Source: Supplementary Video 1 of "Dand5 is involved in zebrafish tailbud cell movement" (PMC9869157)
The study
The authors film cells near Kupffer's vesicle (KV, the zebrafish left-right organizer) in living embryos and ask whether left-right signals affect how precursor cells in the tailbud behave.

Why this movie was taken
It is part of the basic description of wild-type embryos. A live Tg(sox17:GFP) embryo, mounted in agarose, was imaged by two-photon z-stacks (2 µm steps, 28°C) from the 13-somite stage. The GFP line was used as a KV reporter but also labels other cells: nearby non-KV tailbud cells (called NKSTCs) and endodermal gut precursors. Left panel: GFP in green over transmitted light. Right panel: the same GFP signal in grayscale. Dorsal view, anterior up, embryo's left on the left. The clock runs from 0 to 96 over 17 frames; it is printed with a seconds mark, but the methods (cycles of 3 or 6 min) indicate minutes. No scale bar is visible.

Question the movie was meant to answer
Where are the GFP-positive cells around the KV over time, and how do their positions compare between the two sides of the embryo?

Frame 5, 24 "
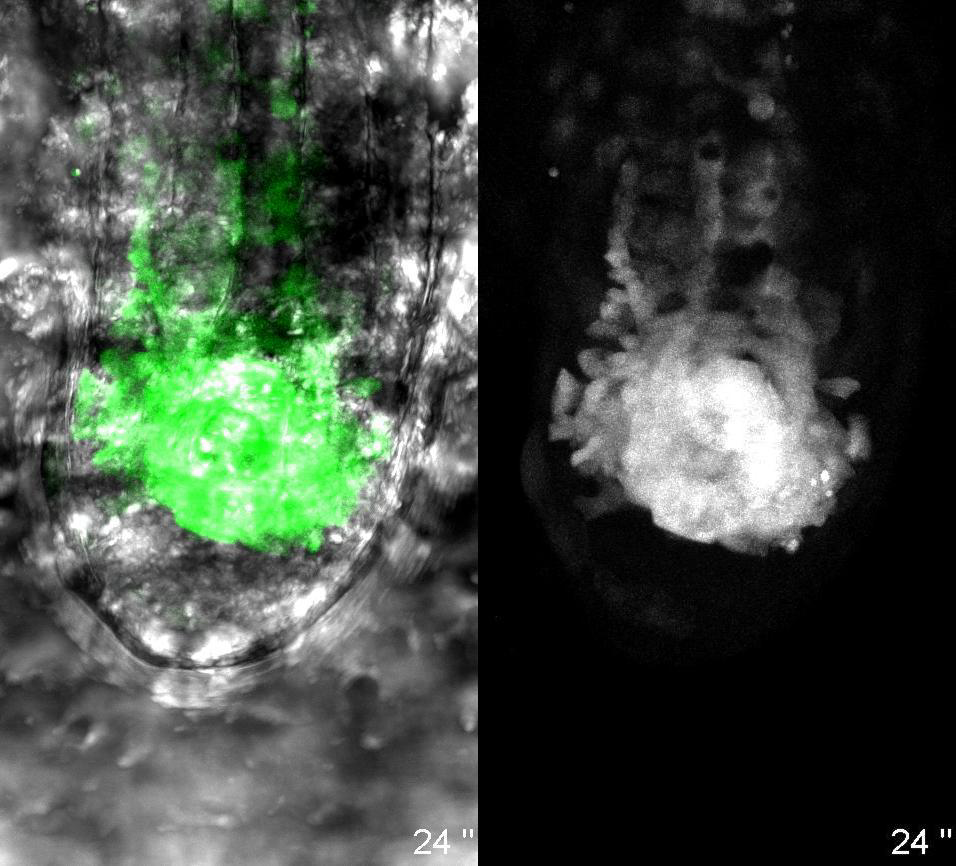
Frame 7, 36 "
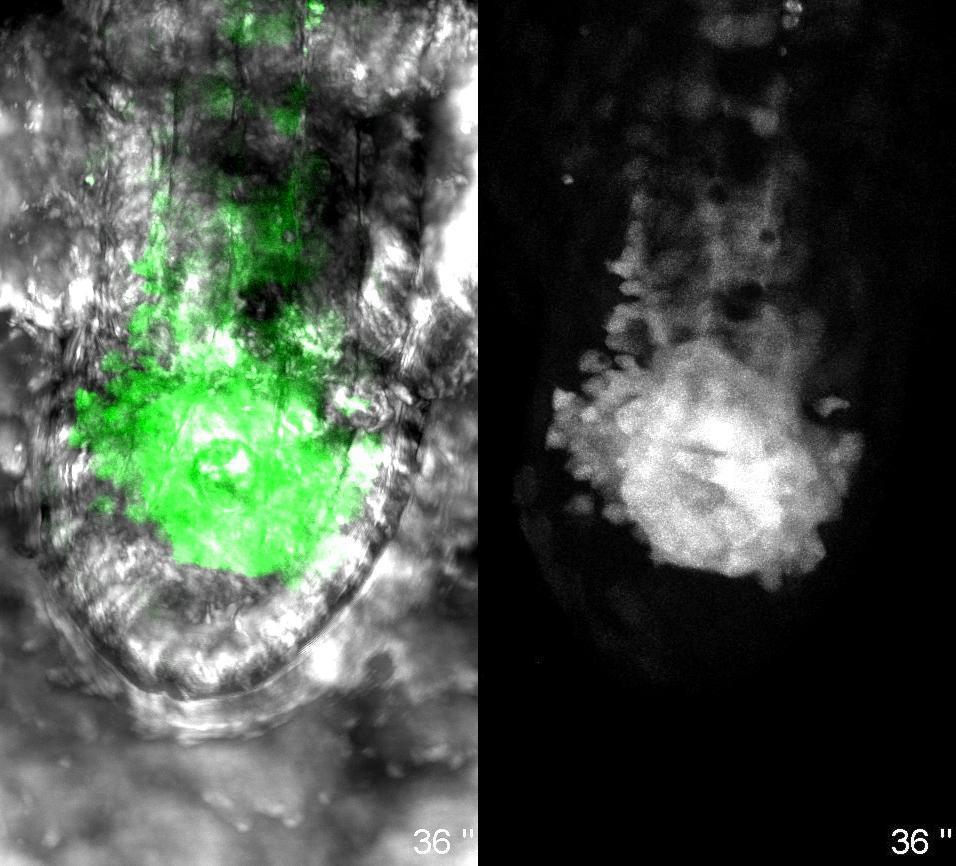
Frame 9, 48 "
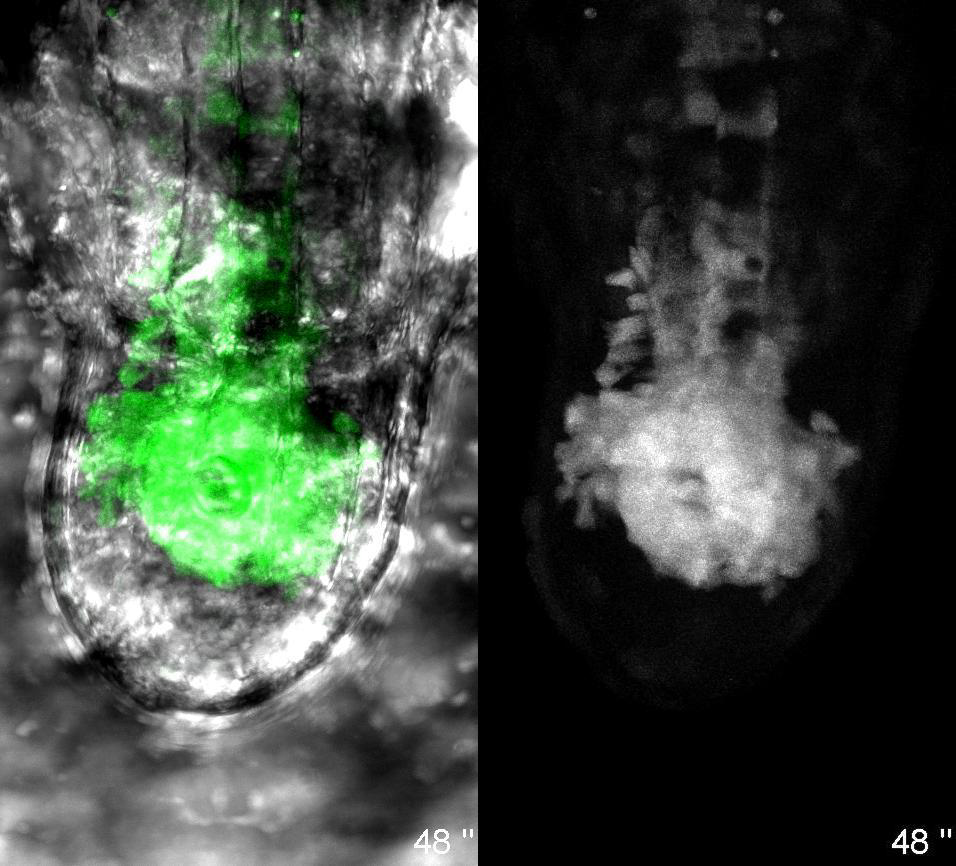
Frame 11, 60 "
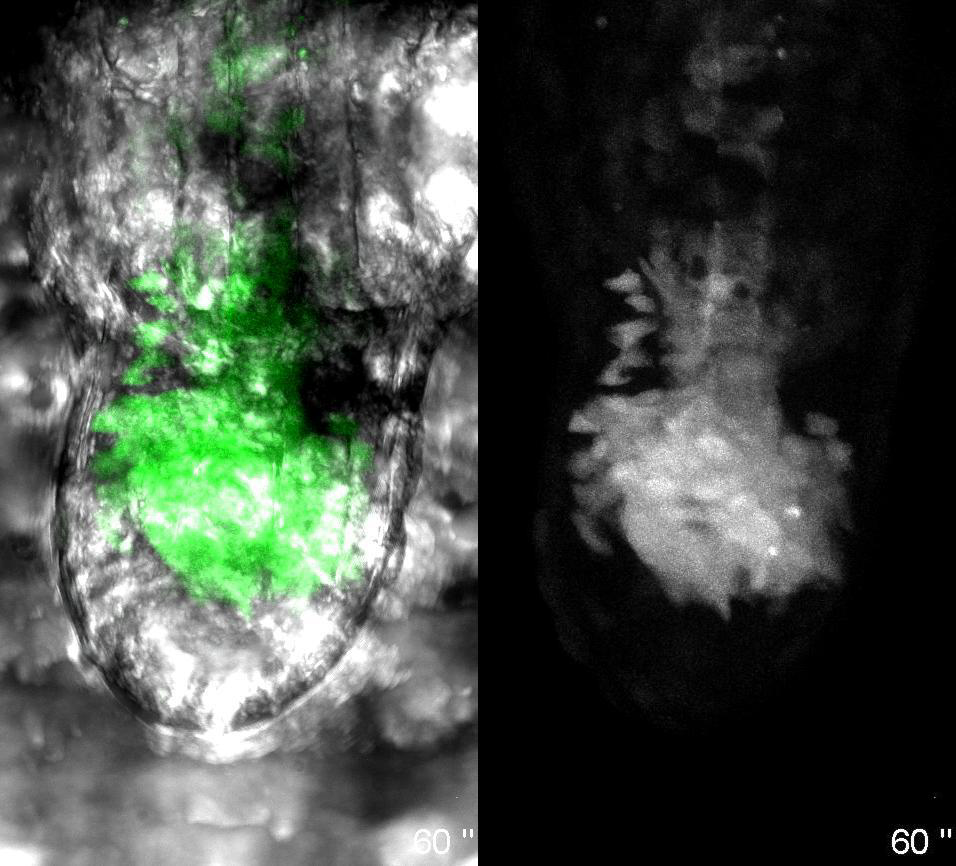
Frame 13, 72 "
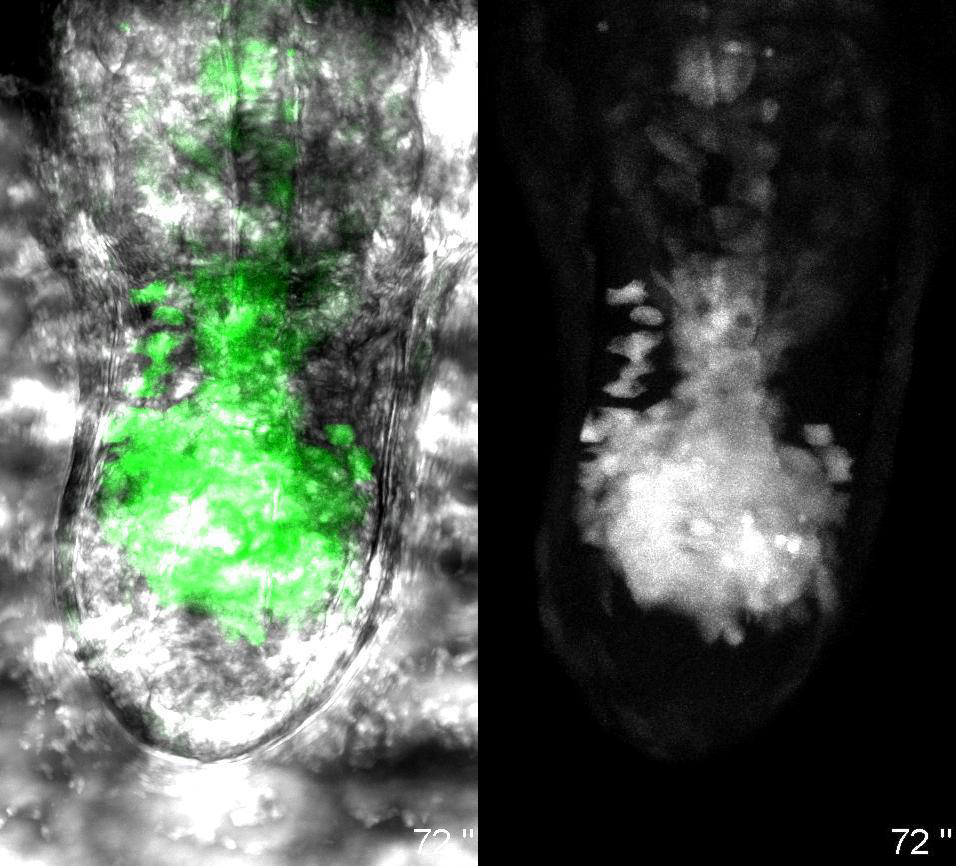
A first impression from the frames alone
A single-row file of labelled flank cells keeps its order and stays almost in place while KV and the midline slide rearward. Seen: a narrow left file appears by clock 24, opens into separate cells by 54-60, and keeps its order and spacing to 96 while KV, the tail tip and adjacent midline cells move rearward. The right side has no matching row. Freely wandering cells would be expected to exchange neighbours. The stable order suggests a shared substrate or tissue boundary that holds the cells, or matched forward migration. Inference: relative to KV, the left cells advance mainly because they are left behind, so a left-right signal could act on adhesion or retention rather than on speed. GFP does not prove NKSTC identity, and one possibly tilted embryo cannot establish a consistent bias.

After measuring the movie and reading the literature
Left tail cells keep order while midline slides
In one zebrafish embryo, five labelled cells on the left of the tail keep their order for an hour and move back much less than the midline and Kupffer's vesicle beside them, so much of their apparent forward migration depends on what is held fixed; whether this holding differs between left and right could not be tested.

The tests that would settle the cause could not be run: there are no mesoderm nuclei, no depth, and no mutant movie of the same stage. What follows is one embryo with a file, and one further embryo for the wider motion.

Future muscle cells leave a cluster behind Kupffer's vesicle (KV) and end up in front of it. The source calls this anterior migration, biased to the left. The first reader saw a left file that hardly moves while KV and midline slide back.

The file is real. All five followed cells keep their order in 10 of 10 steps over 60 min; the order-keeping pairing beat all 119 others each time, and 40 of 40 artificial swaps were caught. Linking by nearest position favours order, and a swap of alike cells within 6 min would be missed. Spacing is only roughly kept: the file stretches by a fifth and is staggered.

It does move: 50 px (18 um) rearward, against 151 px (55 um) for the KV core. In the last 24 min it moves 22.5 px, close to tissue in front (19-30), while the midline beside it moves 46.5 and KV 78. In an earlier 24 min it moves 18, tissue in front 29-33, and the midline 51.5. So it slides against the midline in both windows, but also gains 11-15 px (4-6 um) on tissue in front in the earlier one. There KV, at 28 px, is not outpacing the anterior midline. Pure retention therefore fails; being largely carried, with some forward movement, fits better.

A left-specific hold is untested. In Video 3 a right row (26 px) lies between two left groups (18 and 36), all well below midline (66) and KV (96-123, poorly tracked). In the main movie right cells move more than the file late, and less early. Side and distance from KV are confounded.

The paper's two movies of this embryo use different frames: the offset changes by 153 px. By inference, the file goes rearward in Video 1 and forward in Video 2. A common shift does not overturn left-right differences when tracks cover equal times, and the fixed-embryo bias in distance to KV (Figure 3D, N=14, some pairs reversed) stands apart from it. Photoconverted cells did not show a significant forward bias (Figure 4F).

Ordinary presomitic mesoderm behaviour is the best explanation. Neighbour exchange falls anteriorly (PMC7612712), and notochord slides past somites at later stages (PMC8327291). Earlier left exit remains open: the source saw left first in 6 of 12 embryos, and I timed none.

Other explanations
1. Active forward crawling adding substantially to the position during these frames: about 20%. For: the gains above; lamellipodia in such cells at 10 ss in the source. Against: gain is small beside the slide of midline and KV; order stays constant. Movement before frame 7 was not tested.
2. Left-specific retention: about 8%. For: file left-only; right cells 34 versus file 22.5 px in frames 13-17. Against: opposite sign in frames 8-12 (12 versus 18); Video 3 right row 26, between left values 18 and 36; right cells sit nearer KV, so position and side are confounded.
3. Drift, tilt or projection producing the relative motion: about 5%. Drift cannot move file and midline apart within the same frames; tilt and z could distort side comparison and hide swaps.
4. Non-PSM lineage: about 2%; the source argues against gut by shape, size and position and against lateral plate by a drl reporter (legend only).

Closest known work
Nearest: PMC9869157 (source, opened): same embryo, left-forward file pictured, equal speeds. PMC7612712 (passages opened): neighbour exchange falls from posterior to anterior PSM in zebrafish, which predicts order keeping. PMC8327291 (passages opened): notochord moves posteriorly relative to somites in post-tailbud embryos, less so posteriorly; here the stage is earlier and the midline column unidentified. PMC12211557 (passages opened): KV-derived cells migrate toward the tail tip; different cells. PMC12633790 (abstract only): PSM solidification by cadherin and fibronectin.
Left as new: measured order and motion of this five-cell file relative to midline, KV and tissue in front (1 embryo), and that its forward displacement changes sign between the two published movies (inferred from registration).

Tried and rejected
Transmitted light as mesoderm reference: sides disagree. Video 3 left tissue as reference: forward-back error 11 px. Video 3 right spot: lost at frame 61. Video 2 as a repeat: same embryo. Video 5 as a mutant control: too early, 40 min. Whole-image registration: weakly selective (0.85-0.93 versus 0.71-0.80 for another embryo), redone with patches and wrong-time control. My earlier statement that Video 3 cells are 'held equally' on both sides was withdrawn: one row against two groups in one embryo cannot show equality. Frames 1-6 not linked: cells unresolved.

